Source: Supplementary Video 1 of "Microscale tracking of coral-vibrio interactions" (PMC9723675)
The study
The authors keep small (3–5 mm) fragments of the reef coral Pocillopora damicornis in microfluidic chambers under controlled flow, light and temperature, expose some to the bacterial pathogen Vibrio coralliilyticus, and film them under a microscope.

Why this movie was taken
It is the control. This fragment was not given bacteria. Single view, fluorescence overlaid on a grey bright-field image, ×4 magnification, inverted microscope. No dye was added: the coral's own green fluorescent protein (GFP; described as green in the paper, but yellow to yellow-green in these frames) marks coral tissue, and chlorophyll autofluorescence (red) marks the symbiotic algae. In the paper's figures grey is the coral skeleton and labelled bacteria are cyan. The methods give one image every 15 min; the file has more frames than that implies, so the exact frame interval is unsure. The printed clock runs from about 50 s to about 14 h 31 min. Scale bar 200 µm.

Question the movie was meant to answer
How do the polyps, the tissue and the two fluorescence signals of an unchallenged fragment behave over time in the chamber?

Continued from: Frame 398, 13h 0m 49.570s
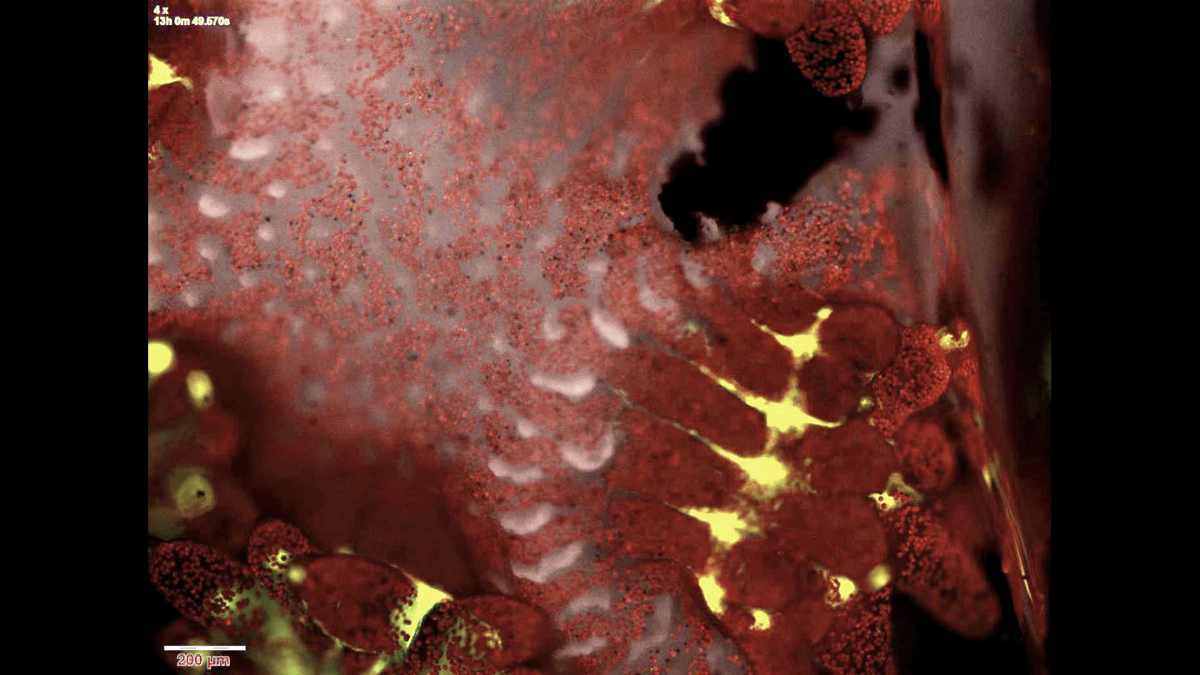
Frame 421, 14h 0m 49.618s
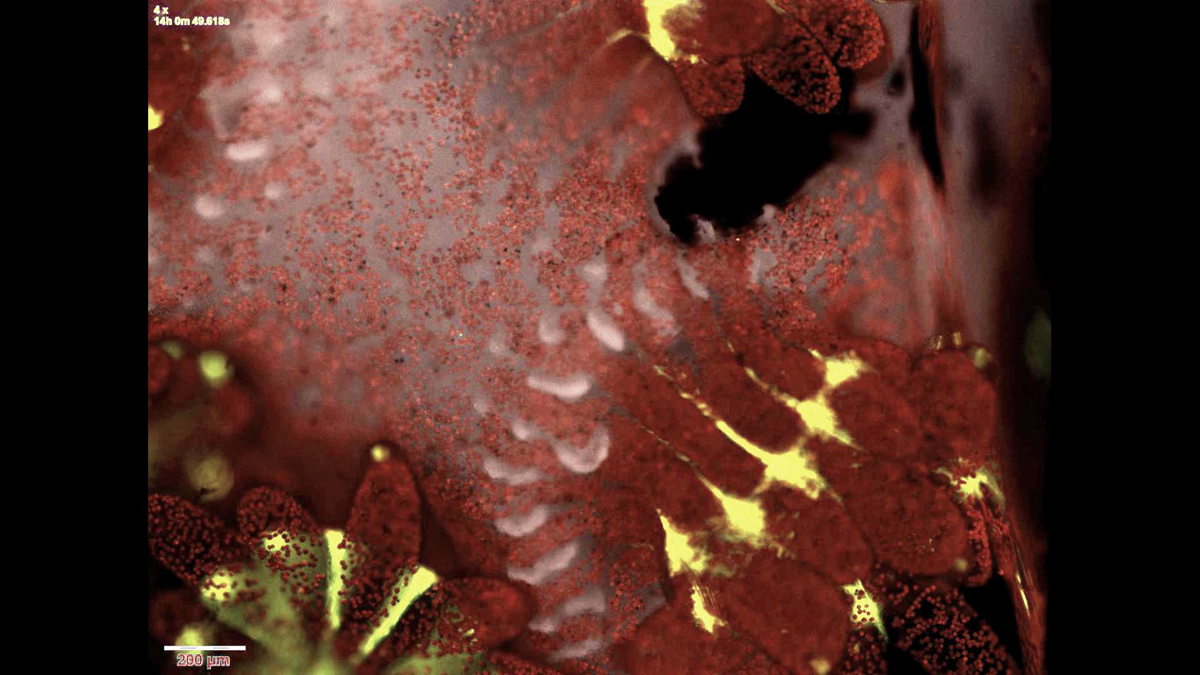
The edge polyp swings its crown to face us, then leans out again, probably by shortening muscle on one side of its column and then the other. By 13 h 30 min its near GFP row has drawn roughly 100–150 µm toward the coenosarc. GFP patches now show on both sides of the crown, the far strips pointing away from the near ones. This is strong support for a ring with radiating strips, as expected if they follow the mesenteries. Two tentacles seen end-on carry a central GFP spot, confirming the separate tip site. By 14 h the row is back outward, most far patches are hidden and the near strips are long again.

The lower polyp uncurls by 13 h 30 min and holds its pose to 14 h, with algae standing out against radiating GFP strips. Such steadiness shows that expansion can be sustained at these sampled times. The gap polyp extends, partly withdraws at 13 h 45 min, then re-extends, again out of step. Beside the gap the coenosarc swells into smooth domes that veil the skeletal projections at 13 h 30 min and lies flat again by 13 h 45 min, so this tissue too fills and empties. It stays continuous, with algae throughout.

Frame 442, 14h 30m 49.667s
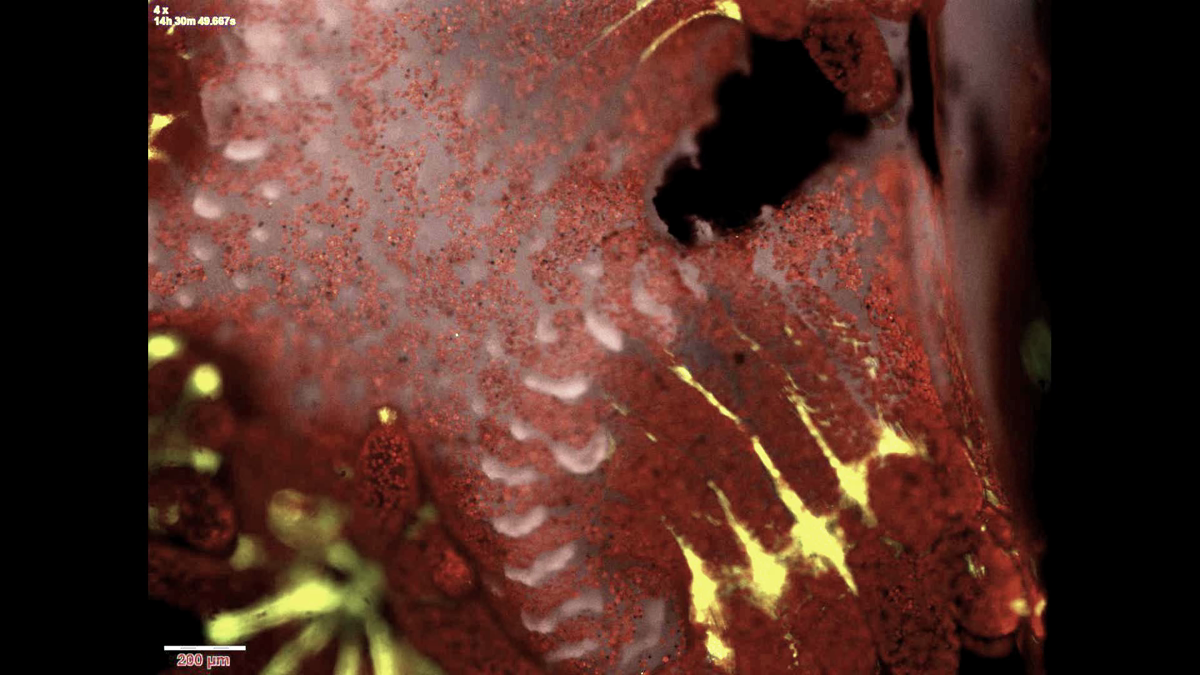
The edge polyp stretches its column again, mostly by 14 h 15 min, probably by relaxing its longitudinal muscles while water stays in the gut. By 14 h 30 min its near GFP row has moved roughly 150–200 µm outward along straight strips that trail toward the coenosarc, while the broad tentacles have shortened or tilted from view. One strip, continuous at 14 h 15 min, is now beaded, and an algae-poor area lies between others. Stretching or fine pleating of the wall would explain both without loss of GFP or algae.

The lower polyp draws in or turns most of its tentacles away, and its GFP strips now converge on a blurred centre, probably the mouth. Meanwhile the three-patch polyp's GFP brightens. The gap polyp withdraws its tentacles stepwise, and its GFP patch draws out into thin arcs, probably strips on its column.

The fragment ends as it began: polyps active and loosely coordinated, coenosarc continuous, algae throughout. The same patch of coenosarc holds about as many visible algal dots as at the start (136 against 132). For an infected fragment, lasting tissue loss would therefore be more telling than retraction or changing GFP patterns alone.

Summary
The coral is a colony of fluid-filled polyps joined by coenosarc over skeleton, with algae living in its tissue. Probably seawater in the gut inflates column and tentacles, and longitudinal muscles shorten them. The edge polyp drew in at 15 min, spread its tentacles by 30 min, then cycled through shortening, leaning and refilling. The lower polyp withdrew near 3 h and 4 h while the edge polyp only shortened; the lower and three-patch polyps vanished together at 5 h 15 min and 12 h, but the three-patch polyp closed alone at 7 h 45 min and returned by 8 h. The edge polyp closed completely only at 11 h 45 min and was stretched out again by 12 h, just as those two neighbours closed. GFP formed a ring at the tentacle bases, strips along the column and spots at tentacle tips; folding and tilt rearranged these. The coenosarc beside the gap was domed at the start, 6 h 30 min to 7 h 15 min and 13 h 30 min, and flattened each time. The coenosarc and its algae persisted to 14 h 30 min.

The skeleton stayed put until 6 h, then turned about 12° by 11 h, moving landmarks by about 80–240 µm. This brought more of the gap into view and affects positions compared hours apart, but at no more than about 25 µm per 15 min near the edge polyp it does not explain that polyp's swings.

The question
This unchallenged fragment keeps its tissue continuous and its polyps responsive, with repeated, reversible withdrawal. The movie answers this clearly for this fragment: compare 49.6 s with 14 h 30 min for tissue, and 11 h 30 min, 11 h 45 min and 12 h for closure and recovery. In the paper's challenged movies, polyps of the surviving fragment also close and reopen, whereas the symptomatic fragment loses its coenosarc; so lasting tissue loss separates the outcomes and retraction does not.

It answers the signal question partly. GFP keeps its anatomical pattern while its visible area changes with posture (8 h 45 min, 9 h 30 min, 13 h 30 min). In one coenosarc patch followed with the skeleton, algal dots stay near 130 and chlorophyll signal falls about 10%, over half of it in the first 45 min as the tissue flattens, so there is no bleaching there. Most GFP is displayed near its ceiling, so its brightness cannot be judged, and focus varies; small algal losses elsewhere could be missed. One fragment cannot define normal variation, and 15-min sampling misses fast contractions.

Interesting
1. GFP is concentrated at tentacle bases, radial strips and tips. The layout is well supported, and patches at the tentacle bases appear in the challenged fragments too; that strips follow mesenteries is probable. Photoprotection or prey attraction, proposed for other corals (PMC9163160), are guesses here. Confocal imaging with muscle and nematocyst stains would locate the cells; feeding trials under light that does or does not excite GFP could test attraction.

2. Column shortening accompanies tentacle lengthening, and the reverse (10 h 45 min, 11 h, 12 h 30 min, 12 h 45 min), with the GFP row shifting about 200–300 µm. This could be seawater exchange within one polyp. I am moderately sure, because tilt contributes and at 6 h 15 min column and tentacles were long together. Rapid three-dimensional imaging of a tracer in the gut, with and without a muscle relaxant, would measure it and show whether the coenosarc domes share the fluid.

3. Neighbours sometimes withdraw together, or one after another (11 h 45 min, then 12 h), yet often act alone. Weak nerve coupling, shared fluid, a common flow disturbance or chance could explain this; my confidence is low. Imaging every second, correlating polyps before and after cutting the coenosarc, and gently touching one polyp would separate these.

